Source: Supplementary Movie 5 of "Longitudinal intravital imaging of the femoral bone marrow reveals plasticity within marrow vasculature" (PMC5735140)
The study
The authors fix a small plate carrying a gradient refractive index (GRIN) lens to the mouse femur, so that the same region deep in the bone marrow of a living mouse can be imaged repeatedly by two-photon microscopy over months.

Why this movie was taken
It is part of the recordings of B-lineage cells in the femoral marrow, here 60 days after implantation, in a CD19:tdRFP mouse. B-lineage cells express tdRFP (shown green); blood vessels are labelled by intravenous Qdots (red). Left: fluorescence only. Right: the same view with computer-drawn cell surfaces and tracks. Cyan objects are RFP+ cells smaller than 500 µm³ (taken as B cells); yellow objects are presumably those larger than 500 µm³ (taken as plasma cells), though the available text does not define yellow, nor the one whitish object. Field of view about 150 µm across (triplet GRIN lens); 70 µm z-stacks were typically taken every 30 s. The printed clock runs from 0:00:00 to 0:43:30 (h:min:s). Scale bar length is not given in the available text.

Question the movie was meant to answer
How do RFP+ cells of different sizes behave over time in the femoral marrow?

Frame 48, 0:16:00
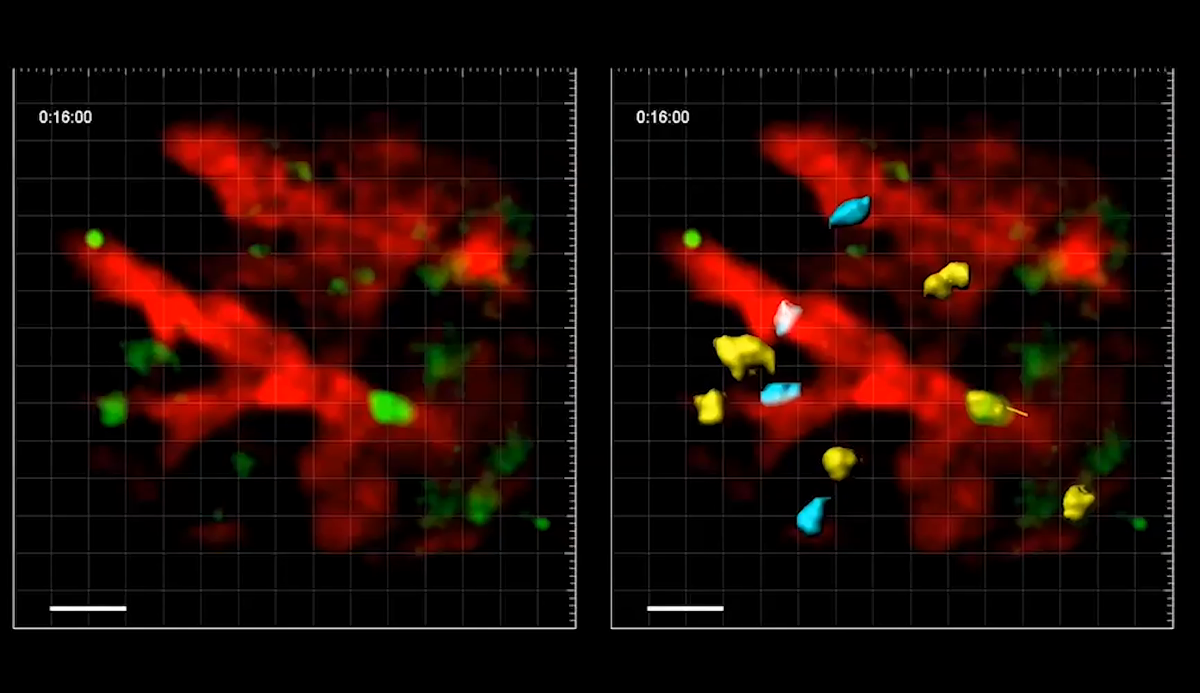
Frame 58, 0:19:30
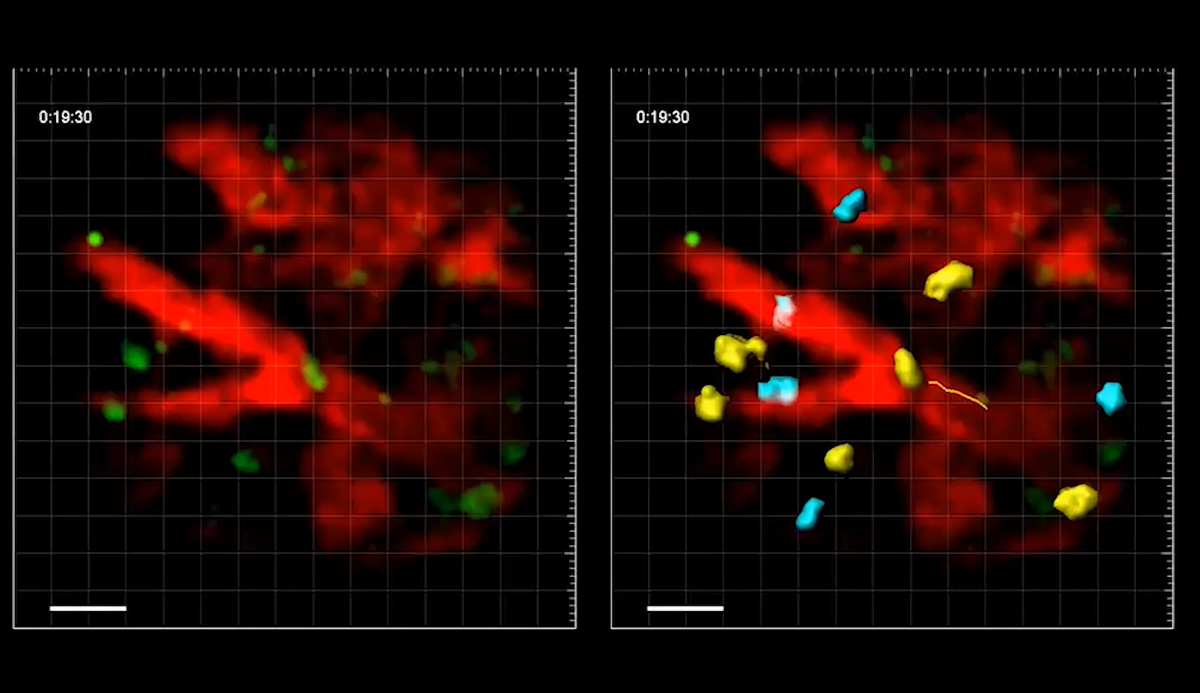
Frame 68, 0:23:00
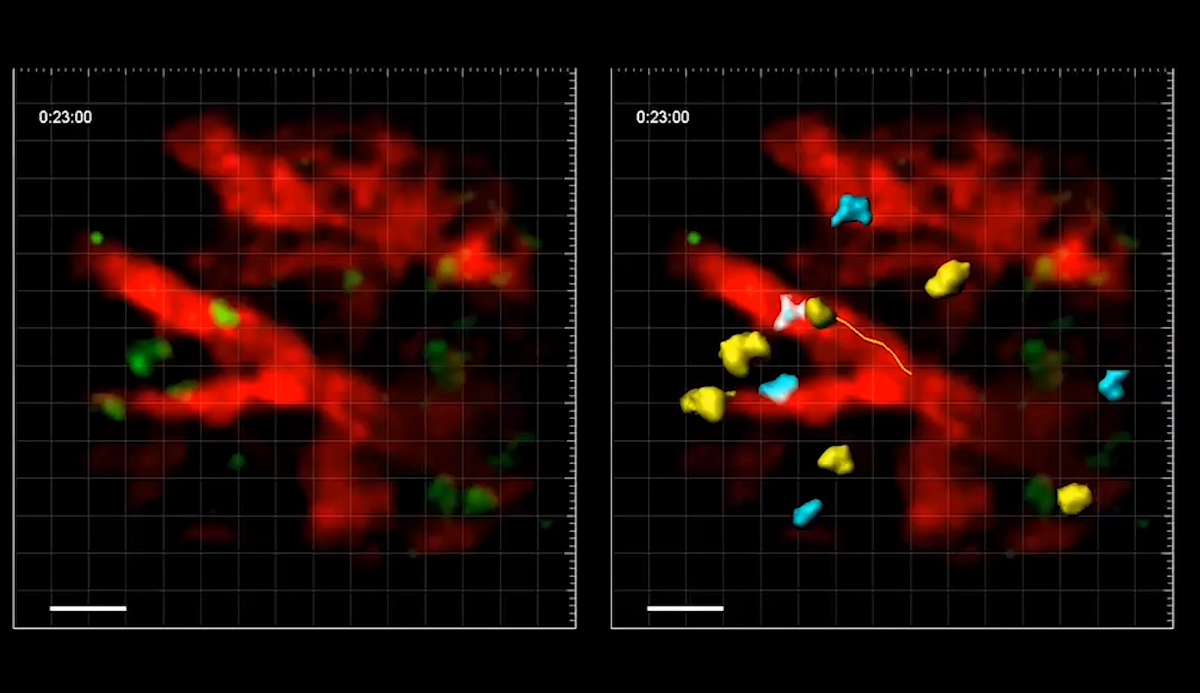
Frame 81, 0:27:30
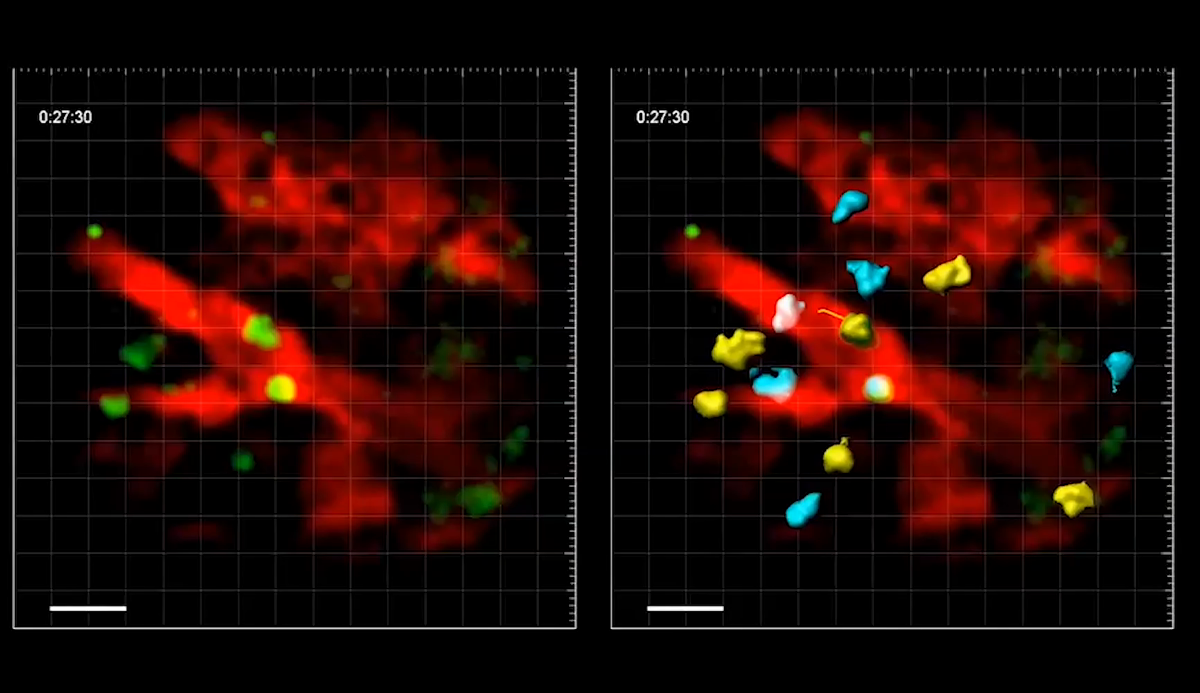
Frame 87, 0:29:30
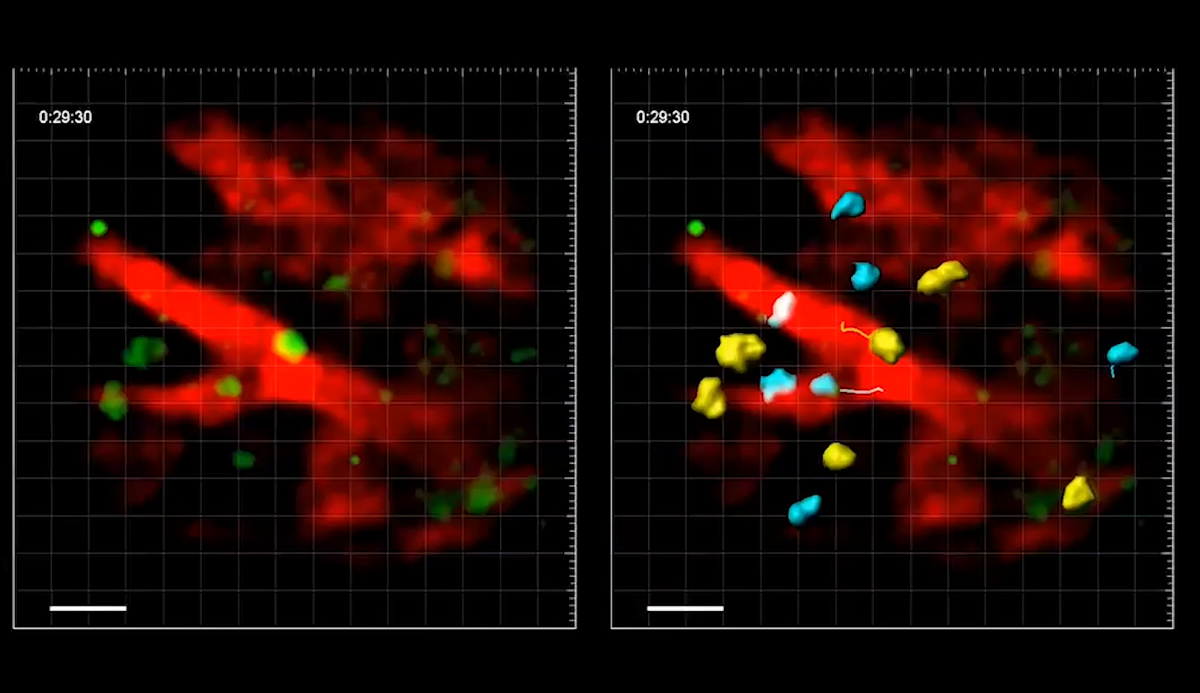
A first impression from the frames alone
One RFP+ cell shuttles both ways along the same vessel, probably inside the lumen. Seen: the cell reaches the right-hand arm by 16:00, crawls through the branch and along the oblique vessel until 23:00, reverses, retraces its route by 33:30, then reverses again and is back at the branch by 43:30. tdRFP moves with the drawn body while residents stay put, and Qdot signal often dips beneath it. Known: crawling patrol of vessel walls is well described for monocytes, while B-lineage cells in marrow are usually discussed as retained in tissue, entering or leaving. Inference: a B-lineage cell may patrol a marrow vessel for nearly 30 minutes without being carried off, which suggests slow flow, strong adhesion, or a position on the outer wall.

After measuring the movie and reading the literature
Marrow B-lineage cell shuttles along a vessel
One fluorescent B-lineage cell in a living mouse's thigh-bone marrow crawls about 65 µm along a blood vessel, turns back, then turns again within half an hour; the authors say in the movie's own caption that it moves back and forth, and the movie cannot show whether the cell is inside the vessel.

Untested first: this projected movie cannot place the cell inside or outside the vessel, measure flow or adhesion, or prove that the cell is a plasma cell.

What is seen is one cell, in one movie, with two reversals; about five other large-class objects in the same view stay put. Following its own fluorescence, not the drawn surface, the cell passes from the right-hand vessel arm through the branch and up the oblique vessel, covering 65 µm in 9 minutes. It turns at 23:30, retraces its route over 14.5 minutes, turns again near 38:00-38:30 and is back at the branch at the end. It travels 162 µm in 29 minutes at a mean 5.6 µm/min. Residents move no more than 3.5 µm, so the tissue is not sliding. Signal weakens at frames 57-58 and 91-95, but steps stay small there and no second body lies on the path, so this is very probably one cell. The first reader's description holds, except that 33:30 is not the second turn.

The motion looks like crawling (inference): the cell stretches and rounds up and moves at similar speeds in opposite directions, which passive carriage by blood would not give.

The luminal reading is not settled. Vessel dye falls to a median 0.64 of its usual value at the cell, against 1.03 for empty vessel. But only 16 of 25 frames fall below the null's 5th percentile, the right arm was not tested, and small cells on the same vessel range from 0.42 to 1.02. The right panel is also drawn with depth: one surface over bright vessel hides the red, another lets nearly all of it through. A cell lying in front of the vessel could therefore make the same dip. On the right arm the cell often hugs the vessel edge. I call it even.

Identity is soft too. The authors separate B from plasma cells at 500 µm³, a 10 µm sphere; this cell's projected diameter is mostly 7-10 µm, depending on threshold.

In montages of three other movies I saw no similar shuttle (0 of 3), but these were not tracked.

The finding is in the source paper: the Movie 5 caption says that a single large RFP+ cell moves back and forth along a vessel. The main-text passages read do not discuss it, and Fig. 4 does not single it out. The nearest other paper opened, PMC11466647, reports a migratory subset of plasma-sized marrow cells in the same mouse line. What is left is only the measured timing of one cell.

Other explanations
(1) Different cells linked into one track, about 4%: against, steps of 6.2 µm or less apart from one 8.6 µm step over about a minute, and one body on the path; for, weak signal at frames 57-58 and 91-95. (2) Drift or breathing, under 1%: against, residents move 3.5 µm or less. (3) Cell on the outside of the vessel wall, about 50%: for, edge position on the right arm and depth-aware drawing; against, its path well inside the oblique vessel's outline and the travelling dip, neither decisive in projection. (4) Carried to and fro by flow, under 3%: against, stepwise motion at 4-7 µm/min both ways and shape changes. (5) A small B cell near the 500 µm³ cut rather than a plasma cell, about 40%: for, threshold-dependent projected diameter mostly 7-10 µm, near the 10 µm cut the authors use, and it behaves like the motile class; against, it was classed large in Imaris. Projection size is not volume. (6) Slow flow or strong adhesion as the reason it stays: not testable here.

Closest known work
Nearest opened: PMC5735140 (source): same cell, same back-and-forth behaviour stated in its movie caption; no lumen claim. Next opened: PMC11466647 (passages read): three-photon imaging of CD19:tdRFP tibia; 37.8% of plasma cells (500-4189 µm³) are migratory, mean displacement rate 0.96 µm/min, and it cites Benet et al. for motile and non-motile plasma cells in Blimp-1 reporter mice. Same: large B-lineage cells in long-bone marrow can migrate. Differs: no passage seen on shuttling along a vessel. Not opened, abstracts only: PMC8485030 and PMC5742122 (monocytes patrolling the luminal endothelium; different cell), PMC5821889 (CD4 T cells migrating inside glomerular capillaries), PMC2823786 (S1P1-dependent immature B-cell exit from marrow). Left as new: only the measured turn times, speeds and path length of one cell; no new biology.

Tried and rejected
Drift as cause: rejected (residents within 3.5 µm). Track-linking error: checked at the weak-signal frames, no second body on the path. Red dip as proof of lumen: an in-place control with an empty-vessel null found a dip (16 of 25 frames below the null's 5th percentile), but the surface-compositing test showed depth-dependent drawing in the right panel, so the dip does not locate the cell; an earlier version of that test with a wrong panel offset was replaced. Uniform green-from-red subtraction as the dip's cause: not favoured, since some bright small cells keep red at ratio 1.0. Extending the shuttle before 14:30: a yellow object with a short curled track sits on the right arm from the start, but its body is lost between about 10:00 and 14:00 while the track persists for part of that gap, so I did not join it.

